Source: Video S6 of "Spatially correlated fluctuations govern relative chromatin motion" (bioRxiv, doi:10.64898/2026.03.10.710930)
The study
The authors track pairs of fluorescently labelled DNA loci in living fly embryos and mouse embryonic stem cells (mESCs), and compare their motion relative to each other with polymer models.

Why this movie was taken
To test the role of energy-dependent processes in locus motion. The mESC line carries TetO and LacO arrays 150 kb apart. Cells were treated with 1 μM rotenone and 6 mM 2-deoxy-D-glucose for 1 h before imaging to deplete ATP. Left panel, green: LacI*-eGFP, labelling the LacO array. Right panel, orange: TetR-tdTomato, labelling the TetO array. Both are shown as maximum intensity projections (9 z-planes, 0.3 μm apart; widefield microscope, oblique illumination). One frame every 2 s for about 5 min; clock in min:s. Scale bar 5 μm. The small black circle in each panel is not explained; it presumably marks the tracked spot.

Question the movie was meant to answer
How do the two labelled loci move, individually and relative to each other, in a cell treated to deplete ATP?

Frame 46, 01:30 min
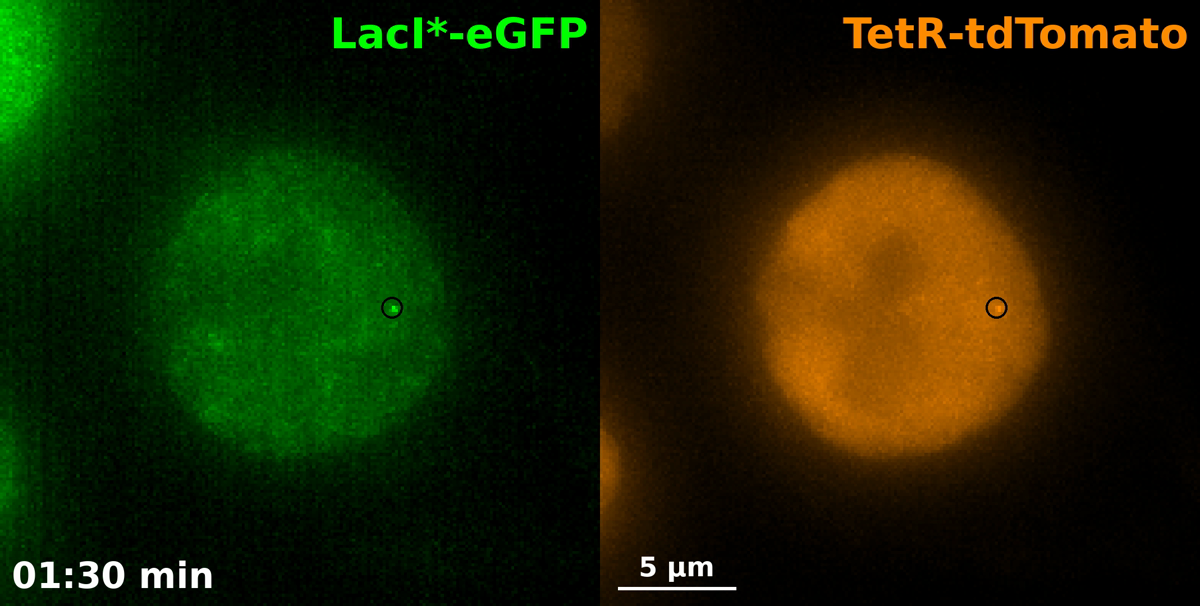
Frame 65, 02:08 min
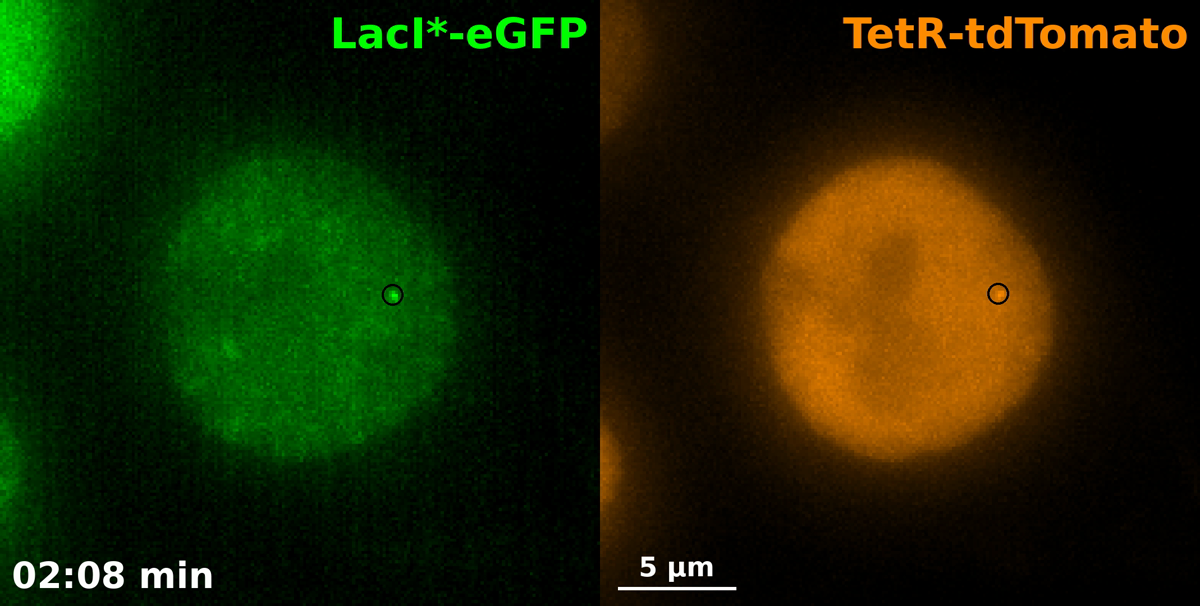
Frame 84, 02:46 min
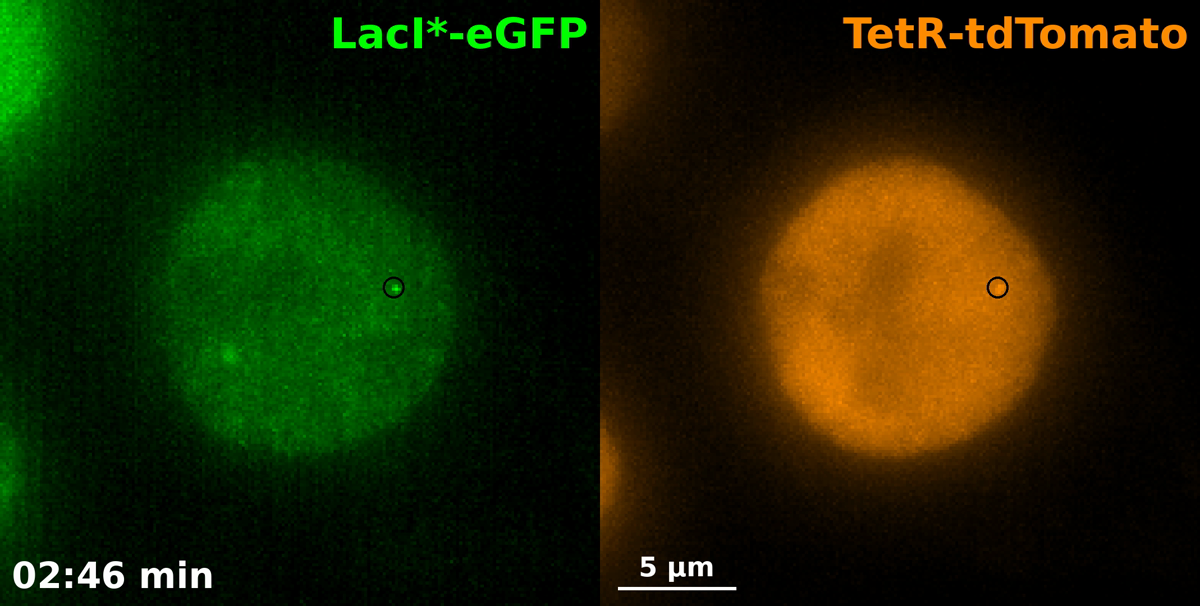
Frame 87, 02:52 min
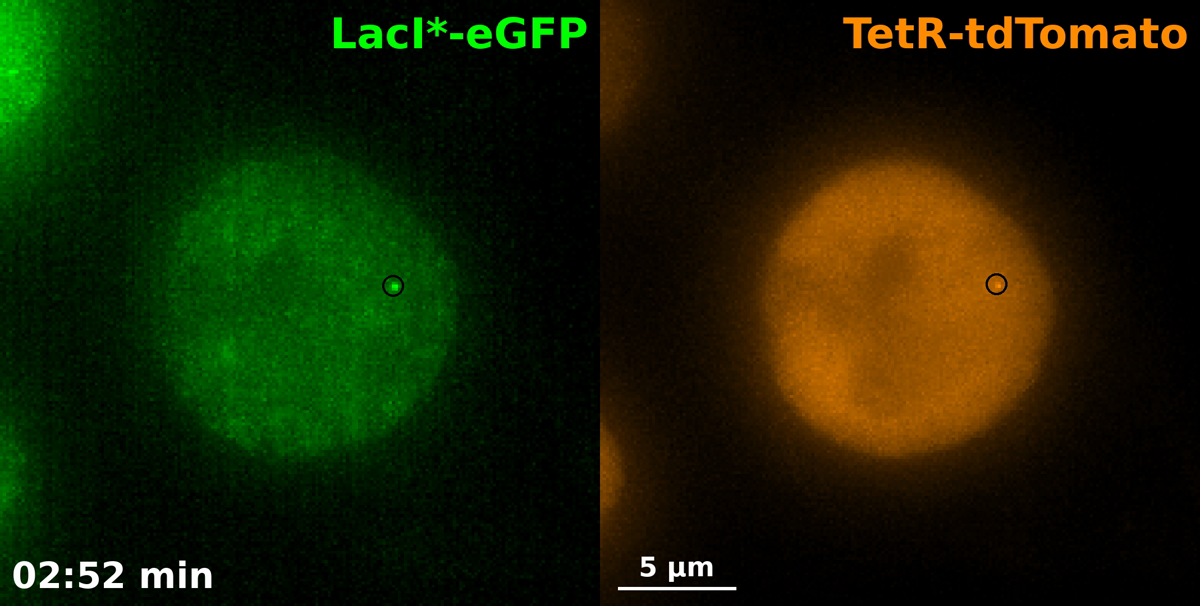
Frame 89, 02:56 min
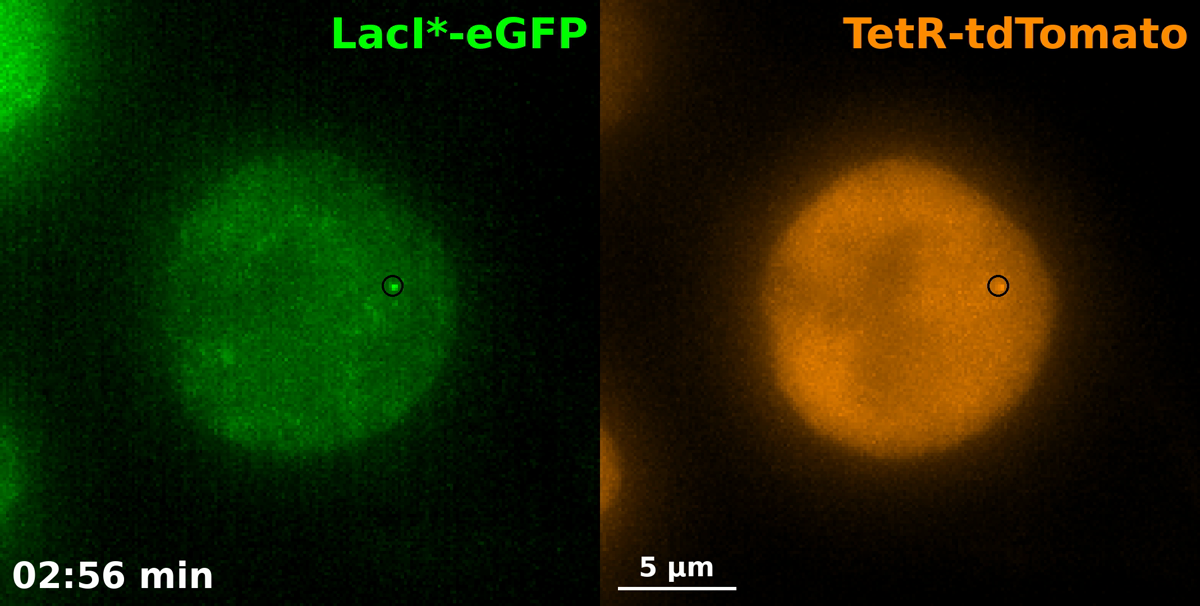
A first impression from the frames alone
The nuclear interior rocks by several degrees and reverses in a cell treated to deplete ATP. Seen: the loci move one way along the nuclear edge while the LacI*-eGFP patch circles the other way and the TetR-poor pattern turns with them. The turn is about 6-8° between 01:30 and 02:08, then out and back between 02:56 and 03:34, with a partial return after 04:16. Known: nuclear rotation in other cells is often driven by dynein, kinesin or actomyosin, which use ATP. Inference: the depletion may be incomplete, or elastic recoil or whole-cell rocking turns the nucleus. The reversals argue against simple one-way relaxation. If residual motors act, the cell is not a clean no-ATP control.

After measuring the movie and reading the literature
Nucleus rocks in one cell starved of ATP
In one mouse stem cell treated with energy poisons, the contents of the nucleus turned together by about 5 to 7 degrees in 40 seconds and then rocked back and forth by a few degrees, so most of the travel of the tracked DNA spot over tens of seconds is the nucleus turning rather than the DNA moving inside it.

What cannot be tested comes first. This is one treated nucleus in one movie, with one untreated cell for comparison. There is no ATP reading, lamina or cytoplasm marker, or 3D stack, so what turns the nucleus, and whether ATP matters, stays open.

What is seen is a turn with reversals. With the tracked spot masked, nuclear texture turned about 7° in green and 6° in orange between frames 46 and 65. All four sides turned the same way, with 1-3% shear and under 1% area change, and both cameras agreed in sign in five of five windows. Using only tissue away from the locus, the first turn is 7.3±0.5° in green and 4.3±0.7° in orange; the later swings are 1-4°. Injected turns were read correctly in green and 10-20% low in orange, and zero tests gave 0.1 and -0.2°. Rocking begins before the flagged window. The reader's 6-8° fits the first turn only.

Several results go against a simple rigid turn. In later swings the locus moves about 6° while the bulk moves 1-4°, and the outline follows only weakly. Tilt or local deformation probably adds to it. An early registration that matched the locus almost perfectly was biased by the moving mask and is dropped.

Rigid motion still accounts for 71% of the locus's mean squared displacement at 20 s and 83% at 80 s, though only 16% at 2 s. Over tens of seconds, this cell's single-locus track mainly reports the nucleus.

The untreated cell turned less: at most 2.7° in 38 s against 7.9°. Its nucleus is elongated and the treated one round, so treatment cannot be credited. Its local locus motion is larger at 2 s but equal at 20 s.

Field rotation is excluded: the neighbour would move about 40 px and moves a few. Residual motors, whole-cell rocking, pushing and recoil all remain. Reversal alone does not prove motors, so the inference of incomplete depletion is allowed but not shown.

The paper plots only pair statistics for this experiment (Fig. 3; Fig. S14); Fig. S3 shows a spot-switching artefact. No rotation is mentioned in passages read or searched. Rotation adds about 1 nm per 2 s to a pair moving about 48 nm, so its conclusion stands.

Nuclear rotation is established knowledge in other cells. The nearest paper opened leaves ES-cell rotation untested. This is a real, modest case of a known behaviour.

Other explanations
Force source (estimates are judgement; nothing here measures it):
1. Residual ATP-driven motors, about 25%. For: reversals; peak speed 19.5°/min against 8.7 in the untreated cell. Against: locus MSD at 2 s after rigid removal is lower in the treated cell (0.0037 against 0.0067 µm²), so the drug may be acting; but the gap is gone at 20 s (0.0209 against 0.0203), so this is weak. One cell each.
2. Whole-cell rocking, pushing by neighbours or elastic recoil, about 45%. For: round nucleus that also shifts by several pixels. Against: cropped neighbour edges relate weakly to the swings (high-passed r 0.12-0.37). No cytoplasm marker, so not separable from 1. The remaining share is unassigned.
Is it a turn at all?
3. Camera, stage or display rotation, under 2%: a 7° field turn would move the lower-left neighbour, about 350 px away, by about 40 px; its edge moved a few px.
4. Tilt or focus change alone, about 10% for the main turn: all sides turn alike and area is stable. It may explain the locus excess in later swings; a projection cannot decide.
5. Noise or marker artefact, under 2%: zero tests read 0.1 and -0.2°, and the result stands with blocks near the marker excluded. Dark frames 113 and 120 were replaced.

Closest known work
Nearest opened: PMC8742348 (passages), live mouse ES-cell cytoskeleton; growing microtubules poke the nucleus, and the authors say further experiments are required to test their role in rotation and positioning of the nucleus. Same: ES-cell nucleus, rotation as an open issue. Differs: no rotation measurement or ATP depletion in the passages read. PMC10022681 (passages): locus tracking and coherent chromatin motion in human cells; no nuclear rotation or ATP test in the passages read. From memory, not opened: dynein-driven (Levy and Holzbaur 2008) and actomyosin-driven (Kumar et al. 2014) nuclear rotation; my guessed id was not in the collection. Left as new: one measured example of reversing rotation in an ES cell under rotenone plus 2-deoxyglucose. Ten searches found no such report, but they also missed the known rotation papers, so absence means little.

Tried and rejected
Whole-disc registration with a mask following the spot: rejected, it leaked the locus track into the fit (16 against 19, 28). Outline angular correlation: weak support only; near-round outline, inconsistent Fourier phases, poor fit in later swings. Neighbour edges: cropped, so used only against field rotation. Effect on the paper's pair statistics: estimated, negligible. A treatment effect on rotation: not claimed, 1 cell against 1, round against elongated.

